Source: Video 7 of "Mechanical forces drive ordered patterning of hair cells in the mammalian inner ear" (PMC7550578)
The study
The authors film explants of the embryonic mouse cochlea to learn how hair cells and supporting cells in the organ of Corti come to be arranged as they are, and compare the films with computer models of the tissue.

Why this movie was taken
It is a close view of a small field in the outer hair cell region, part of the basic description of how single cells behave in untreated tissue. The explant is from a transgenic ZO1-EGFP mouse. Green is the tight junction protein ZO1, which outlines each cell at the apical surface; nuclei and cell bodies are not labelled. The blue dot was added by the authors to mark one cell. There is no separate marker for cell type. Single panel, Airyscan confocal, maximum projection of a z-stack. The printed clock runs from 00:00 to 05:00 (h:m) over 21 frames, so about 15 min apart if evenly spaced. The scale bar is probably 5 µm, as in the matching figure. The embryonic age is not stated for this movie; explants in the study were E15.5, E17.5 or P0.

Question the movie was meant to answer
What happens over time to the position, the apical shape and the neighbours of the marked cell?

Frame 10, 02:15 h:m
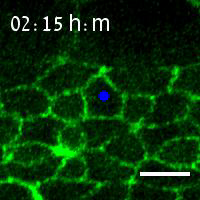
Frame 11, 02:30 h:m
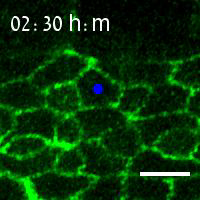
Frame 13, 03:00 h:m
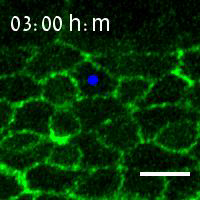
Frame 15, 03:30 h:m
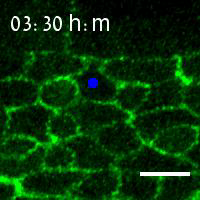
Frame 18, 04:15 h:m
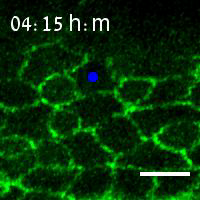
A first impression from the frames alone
A long-lived ZO1-rich cluster is largely lost just before the marked cell resumes its exchange. Seen: a dense ZO1 bar, about 2 to 3 µm long, persists from 00:00 to 02:45. It becomes a crescent at 03:00 and a compact spot at 03:15 to 03:30, and never regains its early size. In the same half hour the upper small cell rounds up and the marked cell's stalled junction opens, two rows away. Known: ZO1 belts couple to actomyosin. Inference: the cluster may have been a load-bearing anchor or crowded multicellular junction, and its loss may have relaxed the patch enough for the stalled exchange to proceed. The notes call the crescent transient but do not connect the loss of the cluster with the exchange. This is one coincidence, so the causal link is a guess.

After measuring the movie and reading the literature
Bright junction knot comes apart as neighbours swap
In one patch of the developing mouse inner ear, a bright knot of junction protein that had sat for hours where several cells meet came apart as those cells changed neighbours, at the same time as, but not before, a separate cell rearrangement two rows away.

Two things speak first against the proposed link. It rests on one cluster and one exchange, and the tests it needs (myosin or tension imaging, ablation, raw stacks, more events) cannot be run on these files. The timing test that can be run does not show the cluster going first.

The movie shows a cell, probably a supporting cell, squeezed into the border row of the E15.5 organ of Corti; the paper reports this and draws it in Fig. 2g. Two rows away is a ZO1-dense bar. It is real: about 2 µm² on average for 12 frames, then 121, 89 and 35 px at frames 13 to 15, without recovery. The field dims at those frames, but other junctions recover and the bar does not.

What is seen is a neighbour change at the bar itself. It lies on the contact between a small round cell and the cell below. That contact closes by frames 15 to 17, while the lower cell gains a contact with the large cell at left: absent in 13 of 13 frames before, present in 8 of 8 after, reaching 3 µm. Over frames 13 to 17 the signal in a wide window falls only 11%, so the ZO1 mostly spreads; by frames 18 to 21 it is down 38%, so some is lost later. I infer that the bar was bright because short junctions were crowded there. In four other cluster tracks viewed, none split clearly, so I make no general claim.

This field is a later crop of Movie 1: the first 12 frames match its frames 18 to 29. The knot is clearly bright there from about frame 10, giving it a life near five hours.

The marked cell's upper junction shortened from 24 to 6 px while the bar was growing, so the bar did not prevent that half. It paused for about an hour and opened from frame 14, when normalised bar signal was still at its earlier level; that signal was below half from frame 15. By raw area the bar began to shrink one frame earlier, and a one-frame lead has a weak correlation of the predicted sign (-0.30), so a small lead is not excluded. The upper small cell had done most of its rounding by frame 8. At the published intercalation rate, about one exchange per hour is expected in such a patch, so coincidence is likely; a shared local pulse is possible.

The nearest known work is Drosophila rosettes whose centres are separable vertices (PMC6894751) and models of stalled vertices. What remains new is one long-lived ZO1-dense vertex in cochlea, unremarked in the passages read.

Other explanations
1. Load-bearing anchor whose loss releases the marked cell: about 5%. For: same half hour; raw area starts to fall one frame before opening; r = -0.30 at a one-frame lead (weak, 19 pairs). Against: the marked cell's upper junction shortened from 24 to 6 px while the cluster grew; normalised signal is at 183-211 (no drop) at frames 13-14, when the opening begins; two rows apart; 1 event. Needs ablation and myosin imaging; cannot be run here.
2. One shared local shear or relaxation pulse resolves both vertices: about 20%, compatible with the best explanation. For: both exchanges begin at frame 14. Against: no tension readout; not separable from chance at 1 event.
3. ZO1 disassembly as the first cause: about 15%. For: net signal is down 38% in frames 18-21. Against: only 11% down over frames 13-17, while contacts were already changing.
4. Focus, depth or bleaching as main cause: about 7%. For: field dims at frames 13-15 and late. Against: junctions recover at 16-17 but the cluster does not; contacts change. Raw stack needed to exclude local tilt.

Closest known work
Nearest: PMC6894751 (opened in passages): in Drosophila, rosette centres are several Sidekick puncta that move relative to each other as rosettes rearrange, and exchanges are delayed without Sidekick. Same: a bright multicellular centre made of separable vertices. Differs: protein, animal, minutes not hours.
PMC11500814 (opened in passages): vertex model; stalled fourfold and higher vertices, cites Drosophila rosettes lasting up to 15-40 min, resolved by tension relaxation. Same kind of stall; theory, other tissue.
PMC8211246 (opened in passages): exchange delay raises rosette numbers in models.
PMC7550578 (opened; source): same tissue and marked-cell event; no cluster.
PMC4775222, PMC7383227 (not opened; abstract openings): multicellular vertices resolve by new contacts; ZO-1 is under tension.
Left as new: one ZO1-dense vertex in mouse cochlea, followed about five hours, ending in its own neighbour change. In 8 searches no paper linked loss of such a cluster to a nearby exchange.

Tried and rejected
Against my own reading: (a) growing peak separation as proof of splitting, withdrawn because peaks were 18-19 px apart at frames 11 and 13 and replaced by contact lengths; (b) 0 of 4 other Movie 1 tracks split clearly; (c) late net signal loss of 38%; (d) one spurious early contact at frame 6 with stronger smoothing; oval-to-lower-cell contacts flicker between frames because a cell between them was unseeded, so not used.
Global dimming or defocus as sole cause: rejected.
Lag test: no clear lead, low power, lengths by eye.
Second spot at the top of the small cell: fluctuates 0-72, mostly lower after frame 9 but back to 52 at frame 21, so spots here change without a matching exchange.
Movie 1 census: 69 linked tracks, 11 of at least 2 h, 6 of at least 3 h; approximate linking, and several track endings are threshold loss, so no loss rate is claimed. Bright pixels near the back-tracked site also occur in Movie 1 frames 1-3 (70-119 px), fall to 0-18 at frames 4-6, then return, as the whole field dims and recovers, so the formation time is uncertain.
Movie 3 also overlaps Movie 1 (0.95); Movie 4 does not match it (0.28-0.29).

